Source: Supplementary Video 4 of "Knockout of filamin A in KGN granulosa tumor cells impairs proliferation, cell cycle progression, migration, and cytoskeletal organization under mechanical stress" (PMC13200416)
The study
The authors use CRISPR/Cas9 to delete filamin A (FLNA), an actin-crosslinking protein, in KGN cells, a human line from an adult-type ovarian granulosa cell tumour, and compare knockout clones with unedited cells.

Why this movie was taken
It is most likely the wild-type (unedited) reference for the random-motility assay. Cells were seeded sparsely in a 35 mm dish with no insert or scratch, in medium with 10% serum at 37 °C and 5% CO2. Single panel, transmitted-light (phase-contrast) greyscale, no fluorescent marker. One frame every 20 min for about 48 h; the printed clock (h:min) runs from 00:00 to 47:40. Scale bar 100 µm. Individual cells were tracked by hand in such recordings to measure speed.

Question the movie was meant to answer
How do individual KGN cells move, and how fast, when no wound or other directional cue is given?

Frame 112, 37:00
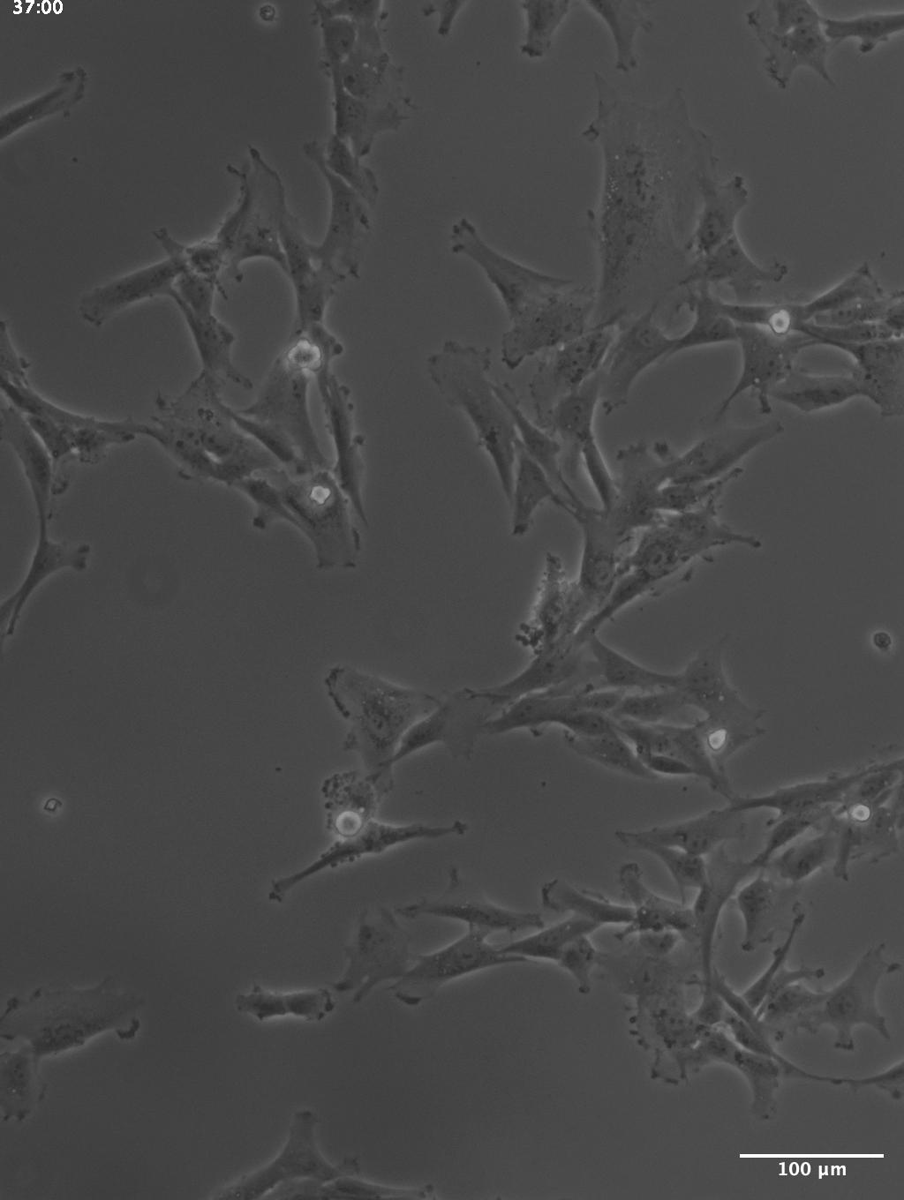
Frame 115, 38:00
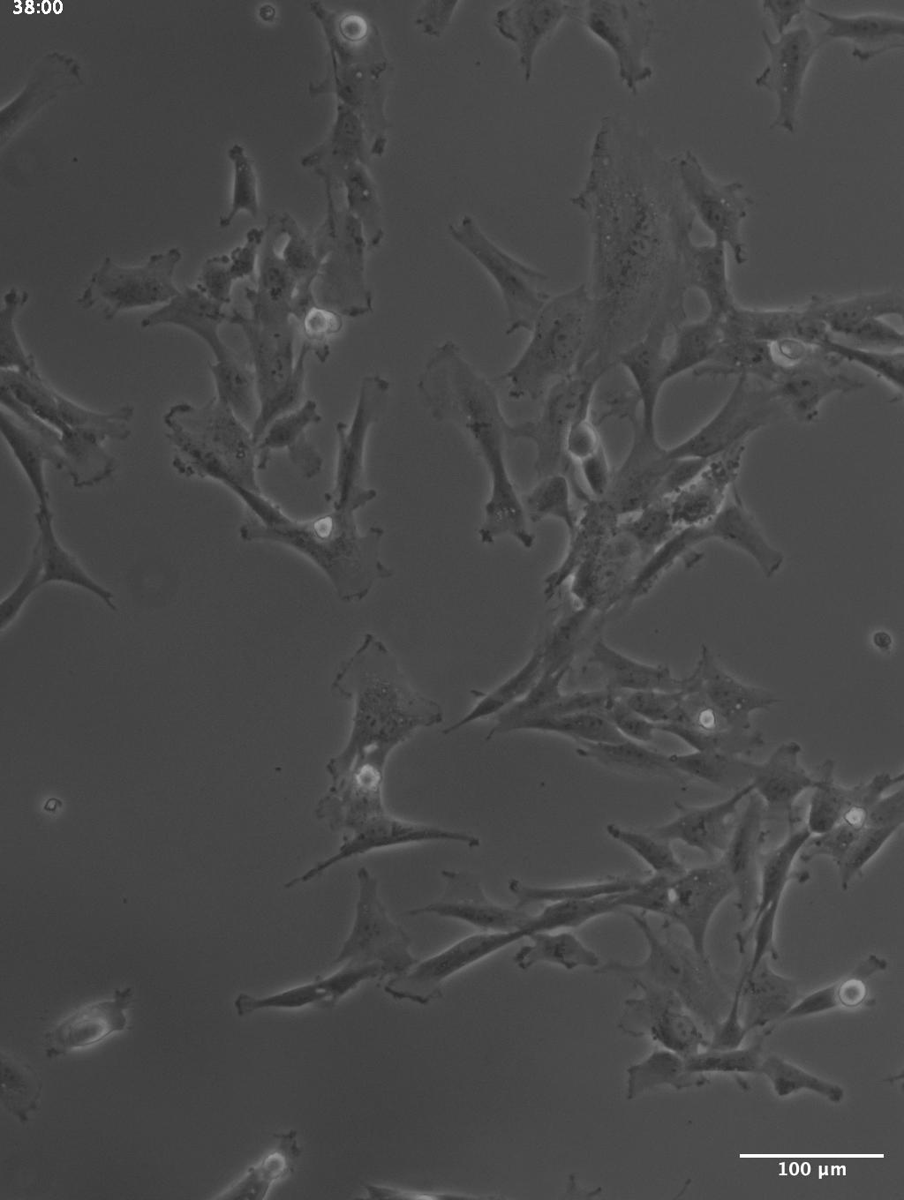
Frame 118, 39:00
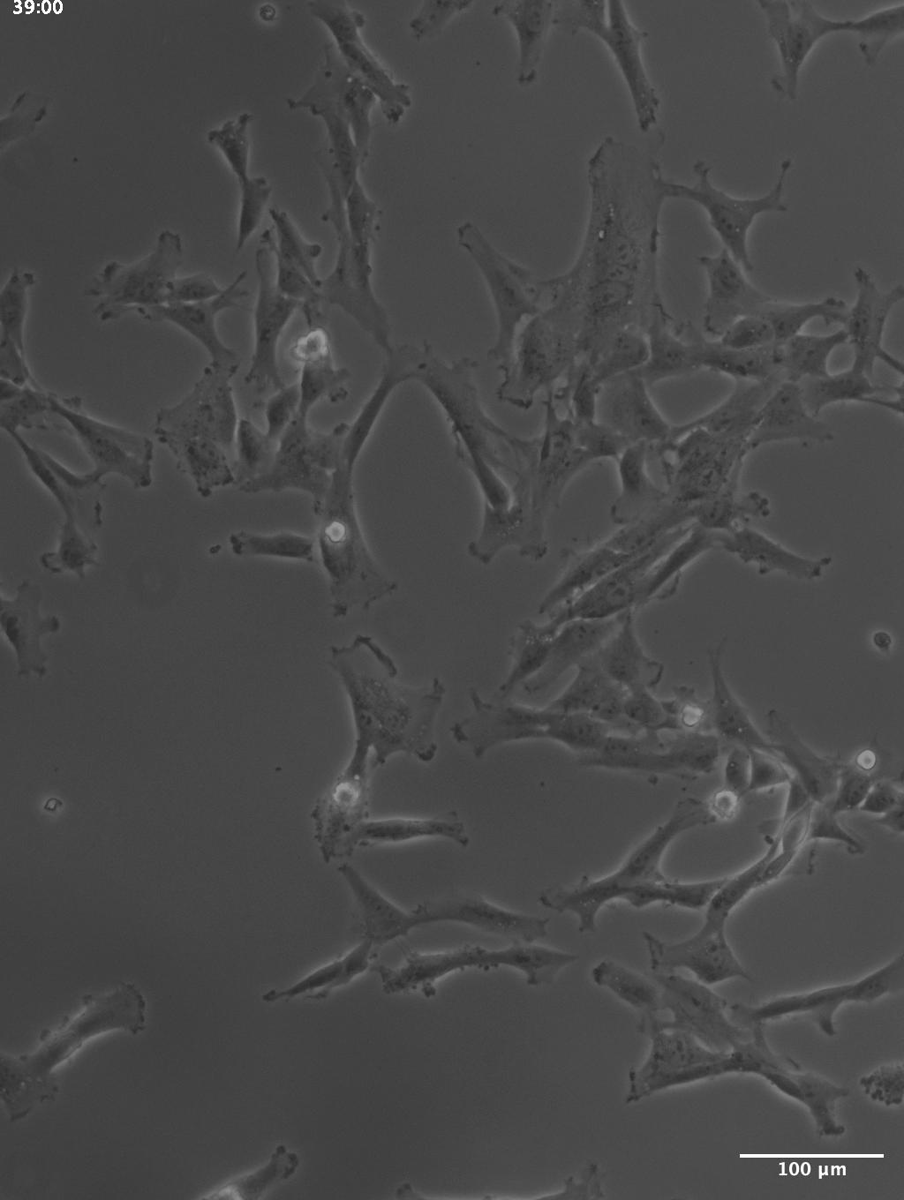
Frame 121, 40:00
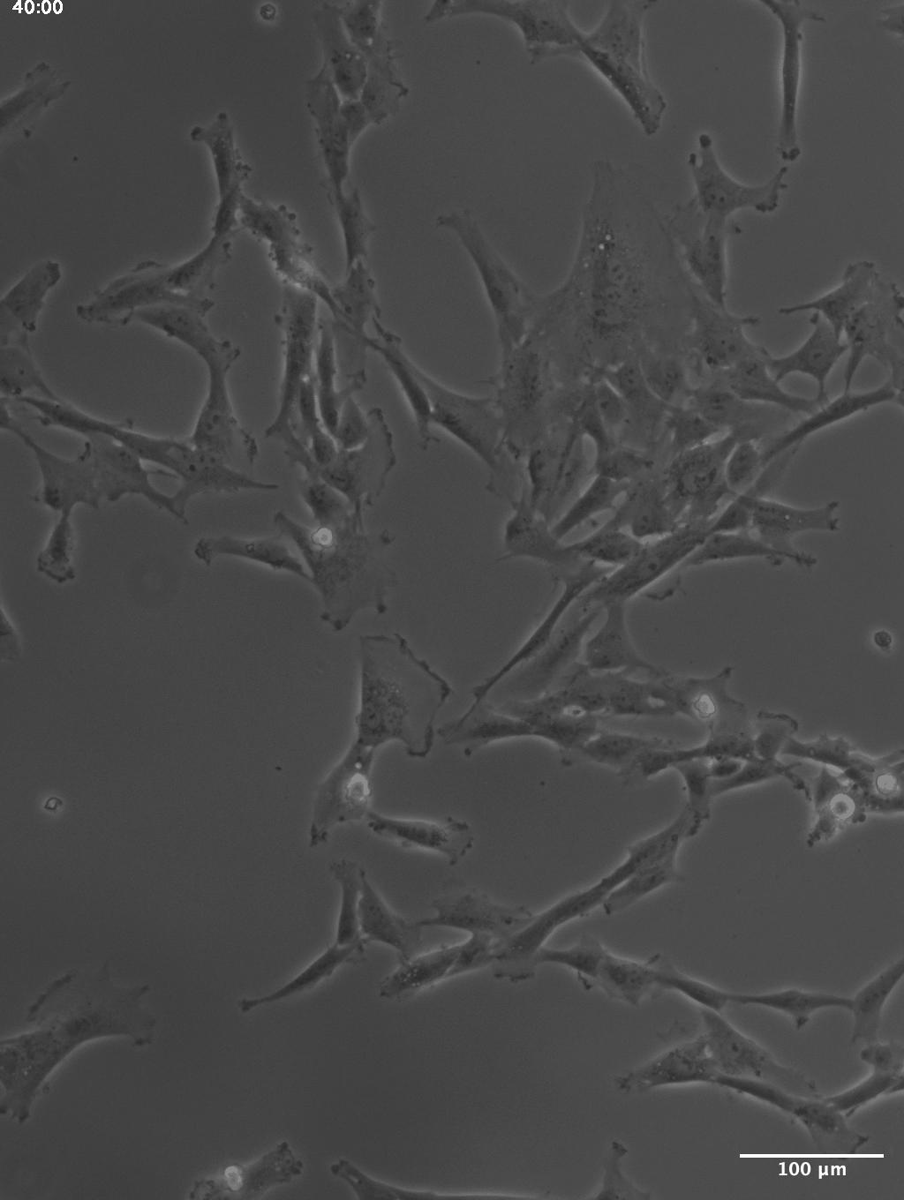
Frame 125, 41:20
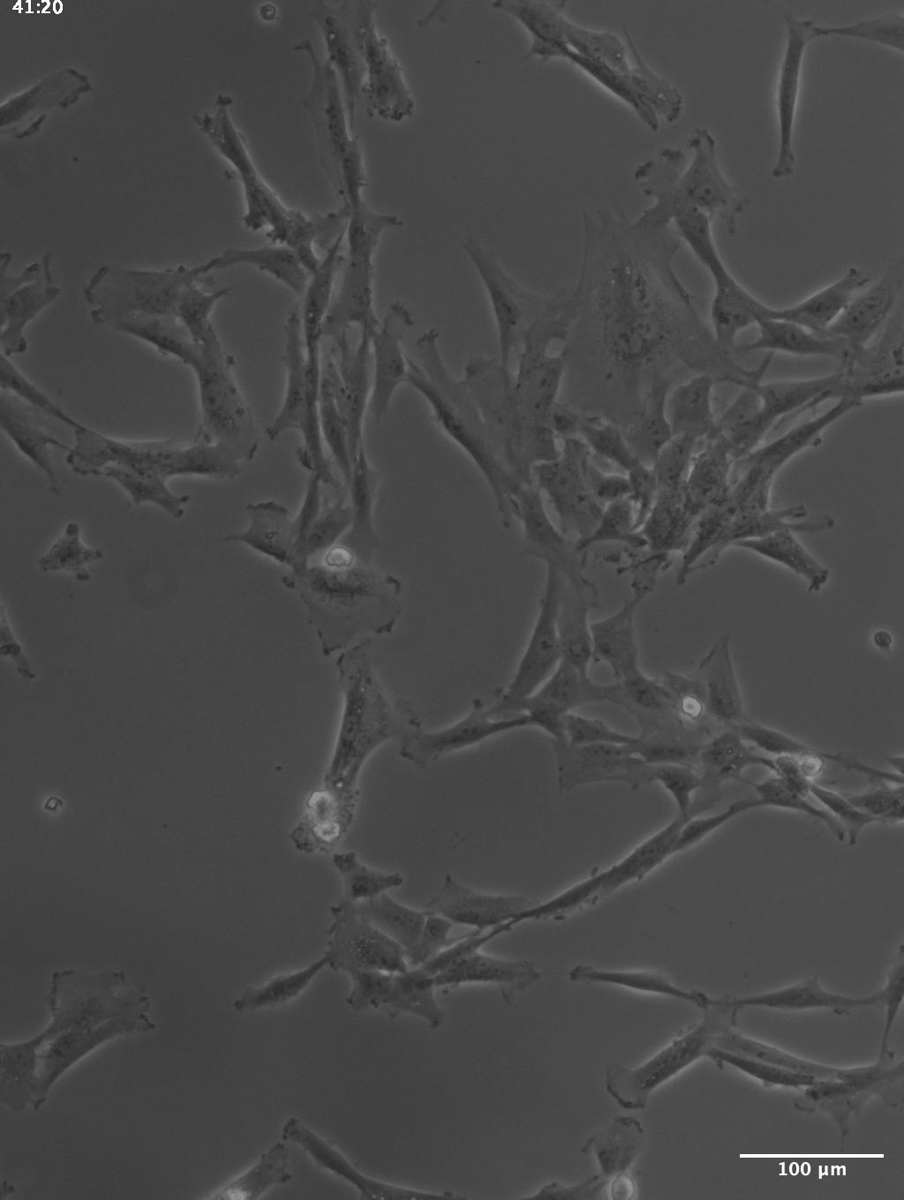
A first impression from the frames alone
Cell-carried landmarks converge over the last 11 h, suggesting network-scale contraction within a 'random motility' movie. The notes describe links breaking and reforming but no net tissue deformation. The persistent bright bodies carried by spread cells can serve as natural fiducials, with the giant cell's centre as a fourth. Rough contact-sheet positions at 36:40 and 47:40 give these separations: upper-left body to central-strand body about 330 to 150 µm; upper-left to mid-left body about 240 to 115 µm; giant cell to central-strand body about 370 to 175 µm. The other two giant-cell distances also shrink, and the sixth pair barely changes. The fixed debris ring near the left edge does not move, and the landmarks move in different directions, so stage drift cannot explain it. Inference: the strands behave as a contracting active network (like dewetting), so link turnover has a net inward direction. With only four landmarks, chance remains possible.

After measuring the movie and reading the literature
Chosen landmarks converge; no field-wide contraction measured
Hand-picked landmarks did move closer together over the last 11 hours, but every shrinking distance involves one of just two far-travelling cells, and the cells that could be tracked across the field showed no overall shrinkage while the culture covered more of the dish.

Not tested: every nucleus was not tracked by hand, no contractility or adhesion inhibitor was used, and the paper has no second wild-type random-motility movie. The movie shows wild-type KGN cells seeded sparsely without a wound (Video 4).

The distances are right. From frame 111 to 144, 5 of 6 landmark separations shrink; for example the upper-left to central-strand bodies go from 335 to 148 µm, and giant cell to central strand from 398 to 183 µm. The approach is progressive and the stage drifts by at most one pixel. One identity fails: the mid-left bright body becomes two at frame 122 and is not visible in 137-143. The 3 pairs without it still shrink.

The proposed network contraction is not supported. All 5 shrinking pairs contain one of two far-travelling landmarks: the upper-left body (187 µm) or the giant cell (176 µm). The only pair with neither stays at 267 to 258 µm. The upper-left body rides a cell with a broad lamella at the free end of its column; the giant, many-nucleated cell comes loose from the top edge and moves down. That they crawl or are released, rather than pulled, is inference.

Do other cells converge? Of 900 seeded patches, 129 passed a forward-backward check. Their pairs 240-490 µm apart show a summed log strain of -0.04±0.05, against -0.52 for the landmarks. Adding a synthetic contraction of -0.52 moved the reading to -0.49±0.05, so a uniform contraction of that size would have been seen. Optical flow agrees. Coverage rises from 42% to 50%, and the largest gap's radius falls from 93 to 71 µm, opposite to dewetting, though division adds cells. Neither of 2 knockout movies contracts, but they are slow and not replicates.

Some measurements go the other way. Patch pairs 100-200 µm apart give -0.22±0.08, and the central box -0.12±0.06; flow gives -0.00±0.02 and -0.03±0.03. Random directions reproduce the convergence with p = 0.005-0.014, though the points were picked after looking. None of 4,000 random sets of four flow tracers shrank as much, but those tracers lost the two movers. A weak local inflow therefore stays possible, about 15%.

The paper uses this assay only for single-cell speed. The nearest paper opened, on endothelial networks, reports growing gaps, unlike this movie. The finding is best read as a few chosen landmarks in a motile, spreading culture.

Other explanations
1. Field-wide network contraction or dewetting: about 4%. For: 5 of 6 landmark pairs shrink progressively. Against: null long-range strain with a working synthetic control; coverage up, gaps smaller.
2. Weak local inflow around the central group: about 15%. For: patch tracks -0.22±0.08 at 100-200 µm and -0.12±0.06 in the central box; G and CS move toward it; central-box coverage rises 0.560 to 0.698. Against: flow -0.00±0.02 at 100-200 µm and -0.03±0.03 in the box; similar-sized negative values with larger errors earlier (100-200 µm: -0.05±0.13, -0.06±0.28, -0.17±0.14); box coverage relative to the field is 1.33 at frame 109, 1.38 at 144 and 1.41 at frame 1.
3. Drift, splicing or body switching alone: about 3%. Drift at most 1 px, no jump in frame differences. ML identity fails, but the 3 pairs without ML still shrink.

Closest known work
Nearest opened: PMC12074657, phase-contrast time-lapse of endothelial networks on Matrigel. Same: elongated cells forming a network whose gaps merge or close. Differs: average lacuna area rises there; here the largest gap shrinks and coverage rises, without Matrigel. Nothing is left as new, because the proposed contraction was not found.
PMC8786814 (passages opened): active-polar-fluid theory in which contractility against traction sets spreading or retraction. Same: the dewetting idea. Differs: theory of cohesive clusters; retraction is not measured here.
PMC11908352 (not opened; abstract): active wetting of epithelial tissues.
PMC2584659 (keyword search of the paper, no match): KGN line behaviour.
PMC13200416 (source): random movement as single-cell speed only.

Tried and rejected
33-frame optical-flow trajectories: they lost the known movers (UL ended at 376,559 instead of 451,704; G moved 36 px down instead of 240), so their random-quad test (0 of 4,000) is reported but weak.
Mean optical-flow divergence: positive baseline without added contraction.
Optical flow underestimates large steps; mean speed 4.0 µm per 20 min, about 0.2 µm/min against about 0.4 in Fig. 5F. The conclusion therefore leans on patch tracks with a synthetic control, which is a uniform contraction and does not test local contraction in single strands.
Automatic linking of UL failed after frame 126 and was replaced by crop positions refined to the local peak.
First flow runs gave no output; rerun in checks.

